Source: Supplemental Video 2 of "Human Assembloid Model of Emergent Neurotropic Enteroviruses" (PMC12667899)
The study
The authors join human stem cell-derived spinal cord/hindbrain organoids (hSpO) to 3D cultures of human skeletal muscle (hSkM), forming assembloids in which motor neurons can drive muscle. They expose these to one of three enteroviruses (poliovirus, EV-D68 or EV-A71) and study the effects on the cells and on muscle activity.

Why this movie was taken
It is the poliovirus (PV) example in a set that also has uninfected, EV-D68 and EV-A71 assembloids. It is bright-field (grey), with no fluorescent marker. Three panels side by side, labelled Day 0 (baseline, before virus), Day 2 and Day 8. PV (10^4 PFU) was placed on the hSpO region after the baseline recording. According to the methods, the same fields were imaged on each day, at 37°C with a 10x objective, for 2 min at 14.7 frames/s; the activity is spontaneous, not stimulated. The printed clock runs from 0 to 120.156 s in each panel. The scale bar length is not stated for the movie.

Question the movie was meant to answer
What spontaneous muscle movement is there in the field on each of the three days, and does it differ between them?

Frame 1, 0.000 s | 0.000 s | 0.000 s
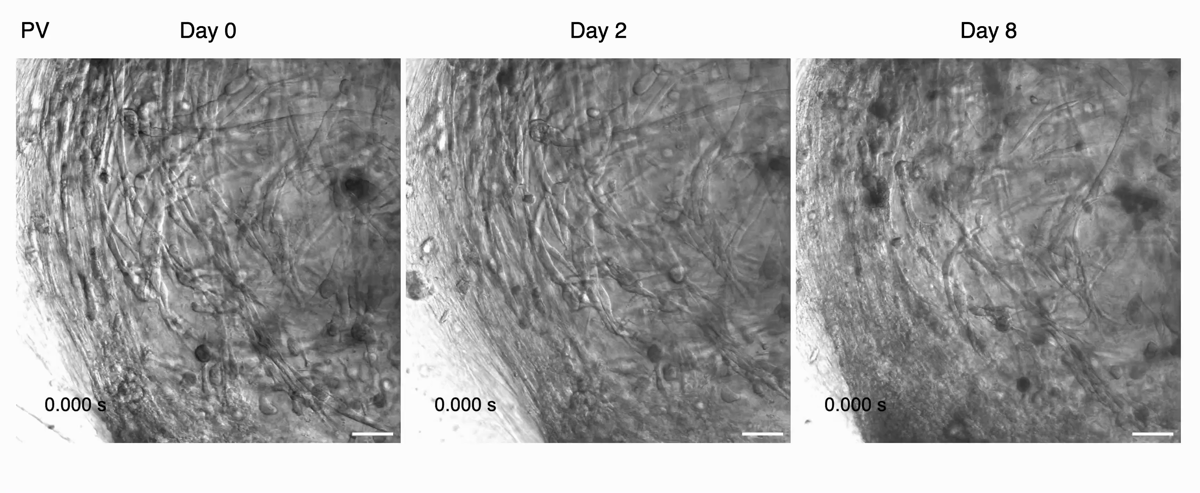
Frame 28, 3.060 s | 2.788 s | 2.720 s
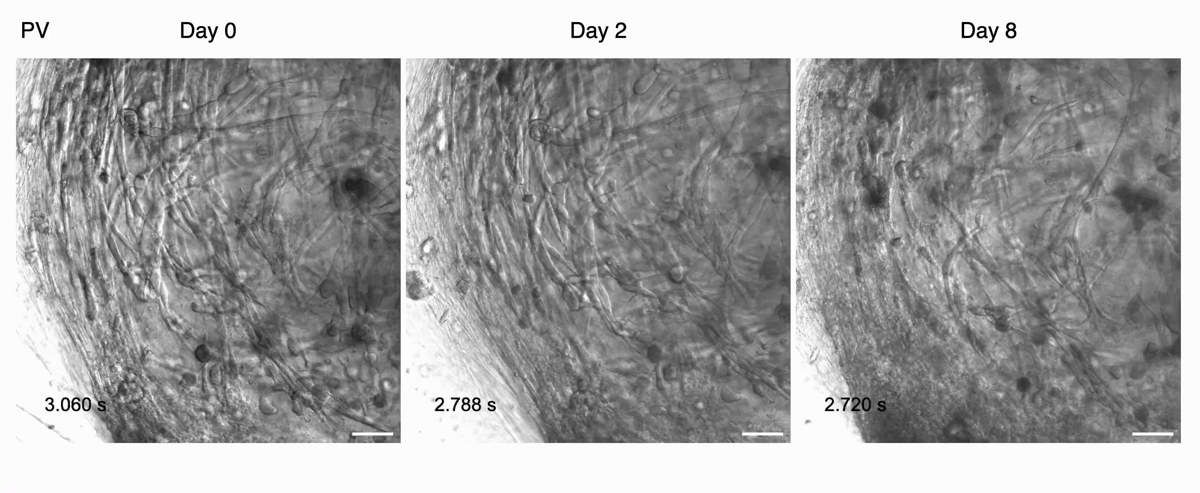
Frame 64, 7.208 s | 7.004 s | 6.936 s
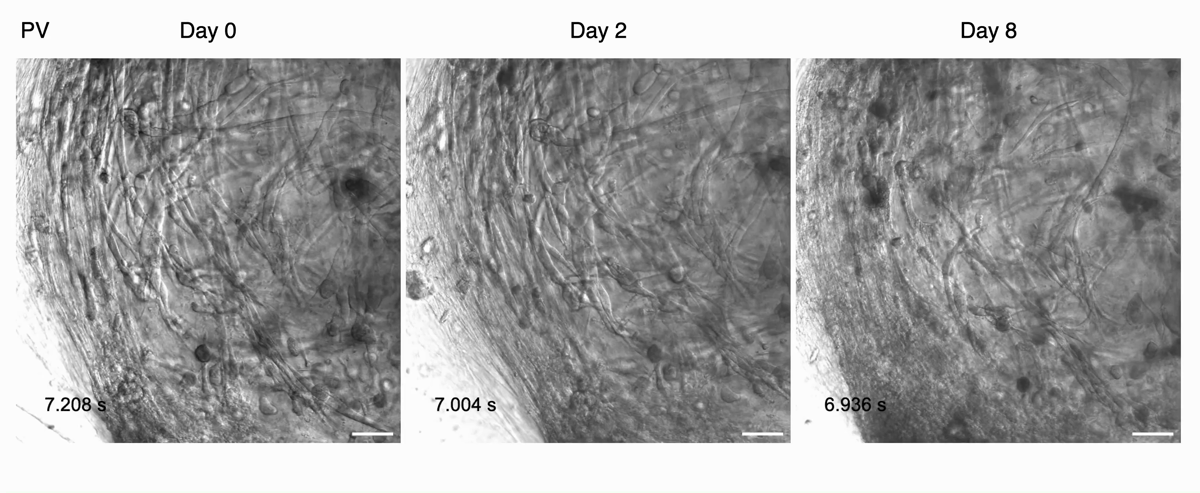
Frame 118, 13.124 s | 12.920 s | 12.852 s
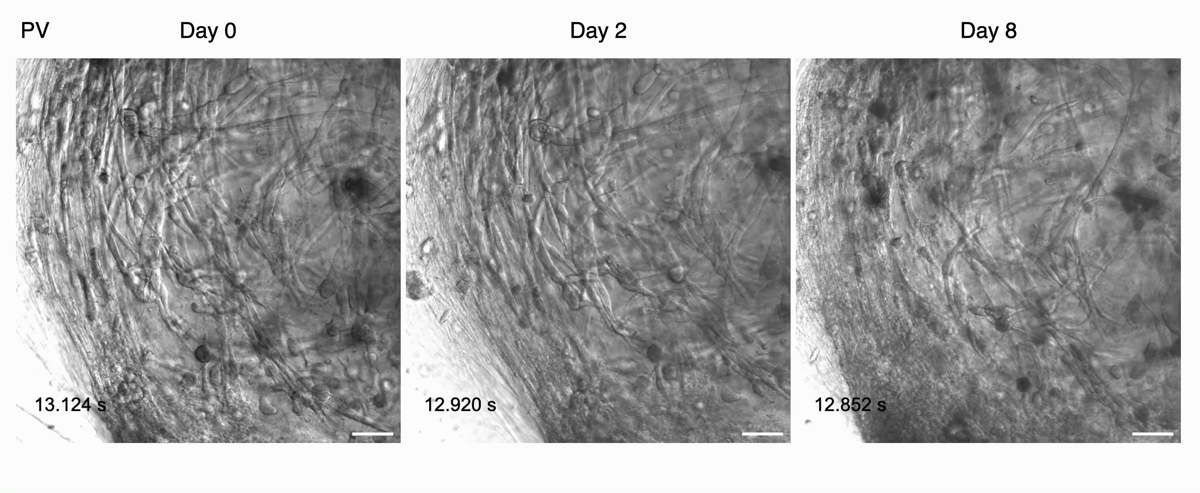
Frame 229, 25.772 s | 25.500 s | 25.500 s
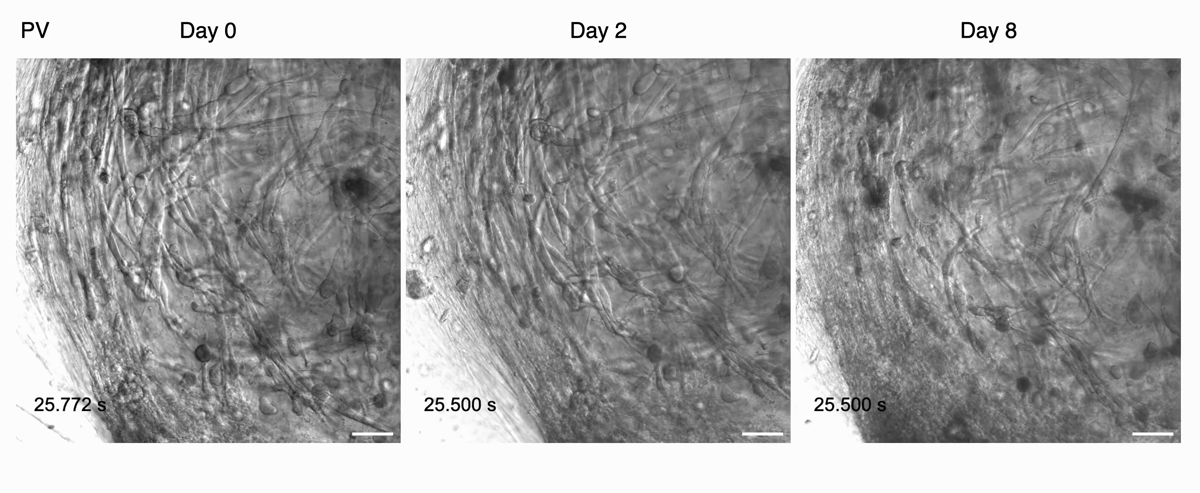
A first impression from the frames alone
On Day 8 many deeper fibres keep their elongated form but do not contract, while the margin looks degraded. Seen: the Day 8 margin is granular with dark clumps and few distinct fibres. Deeper in, long fibres and their crossings remain recognisable yet stay still, except for one strand. Inference: the field may hold two kinds of silence, fibre degeneration at the margin and lost drive or lost excitability deeper in. Shape alone does not show that a fibre can contract, and focus may differ between days.

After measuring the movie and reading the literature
Silent muscle after poliovirus: frayed edge, fibres inside
In one field of lab-grown human muscle filmed eight days after poliovirus was added, the edge had lost most of its parallel fibre order while many fibres further in kept their shape, and almost nothing moved except one weakly twitching strand and the bundle moving with it; why the two regions were silent was not tested.

What cannot be settled comes first: the movie does not show why the muscle is silent. Stimulation and viability tests are needed, and I found none in the paper. All statements concern one poliovirus field.

Before infection and on Day 2 the curved margin and a bundle of crossing fibres inside it move most (99th-percentile displacement 0.71 and 0.45 px, then 0.90 and 0.83 px), while the far interior moves little (0.19, 0.30 px). On Day 8 all three regions lie near 0.1 px, and added test twitches of 0.2-0.3 px are recovered in each. The uninfected field stays active (0.34 px); EV-D68 and EV-A71 fall to 0.12 and 0.15 px, with a faint residual patch in EV-A71.

The contrast in structure is real but relative. Parallel order at the margin drops from 0.65 to 0.42; centre and interior drop less (0.49 to 0.40; 0.35 to 0.33). Plain blur does not reproduce this, and fine grain increases. Several results speak against reading it as proof of dead fibres: the final rim value matches parts of the contracting uninfected tissue, the EV-A71 rim lost order by Day 2 while still contracting, and the lower PV margin was partly granular at baseline.

Two corrections follow. The far interior was quiet from the start, so the informative loss is in the central bundle. And inner fibres are not all still: one strand gives 31 small events, none inverted, and 17 of 17 central-bundle events coincide with it, with displacement pointing toward it. This suggests that the inner mesh is still mechanically joined and that at least one unit contracts; joint activation is not excluded. A look-alike strand is visible on Days 0 and 2. It gave 8 events above 0.1 px on Day 0 and 21 weaker ones on Day 8, but a numerical test of identity was no better than chance draws.

The 'two kinds of silence' remain a hypothesis. Lost neural drive fits quiet but recognisable inner fibres, since antigen lies mainly in the spinal organoid. Rim damage by muscle infection is possible: Fig. 1B shows sparse signal in PV muscle, and EV-D68 alone can abolish contractility in human muscle (PMC12413549). But both regions are equally silent, and rescue by rupintrivir does not separate nerve from muscle.

The source paper already plots the loss of contraction. What is left is a modest detail: where order was lost and where motion persisted, in one field.

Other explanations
1. One cause, loss of drive, for both regions, with rim disorder from disuse or culture age: about 25%. For: equal silence; order and contraction dissociate in A71 Day 2. Against: uninfected rim did not lose order from Day 2 to 8, one field only.
2. Direct muscle infection as the main cause in both regions, inner outlines preserved but inexcitable: about 15%. For: sparse dsRNA signal in PV hSkM and more with EV-D68 in Fig. 1B, Day 2; EV-D68 alone abolishes stimulated contractility of human muscle. Against: antigen reported mainly in hSpO; one strand still contracts.
3. Margin change mostly from focus, field shift or debris lying over intact fibres: about 10%. For: tissue moved; some order returns under heavy blur. Against: fine texture rises; plain blur of Day 0 does not reproduce it.
4. Compression or low contrast hiding motion: under 3% (injection).
For the bundle: passive pull by the strand against joint activation. The zero-lag timing at 0.23 s sampling cannot separate them; vectors pointing toward the strand favour a pull.

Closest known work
PMC12667899 (source, opened): same movie, reports the loss of contraction; no regions or fibre form in passages read.
PMC12413549 (opened, passages): nearest outside paper. EV-D68 infects human iPSC-derived 3D muscle without neurons, causing tissue damage and complete loss of stimulated contractility at 7 days. Same: damage with lost contraction. Differs: virus, no neurons, no margin-versus-deep map in passages read.
PMC13517452 (opened, passages): EV-A71 and EV-D68 in neuromuscular organoids suppress neural and muscle gene programmes. Differs: no poliovirus infection or contraction map in passages read.
PMC4273590 (search abstract only): denervated muscle fibrillates; an untested idea for the strand.
PMC7909653 (search abstract only): human myotubes without neurons typically do not contract spontaneously, so silent intact fibres after loss of drive are expected.
Left as new: only the position of order loss and of residual motion in one PV field.

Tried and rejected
Codec cross-talk between panels: rejected (|r| < 0.1). Undetectable motion at the margin: rejected by injection. Plain defocus: not supported. That strand events on Day 0 were hidden by noise: Day 8-sized events added to the Day 0 trace were counted (29 against 8 above 0.1 px), so the higher Day 8 count is not a threshold effect; Day 2 cannot be compared, as it has as many or more negative than positive deflections at small thresholds (4 positive, 18 negative above 0.1 px) and 3 clear events. Numerical strand identity across days: not shown. My first statement that no comparable residual patch exists in EV-A71 is withdrawn: a faint one is there, in a block picked for its size. The trend 'more often but three times weaker' is narrowed to Day 0 against Day 8. Full registration of days was not attempted; regions were drawn by hand. A check failed on syntax and was repeated as a check.

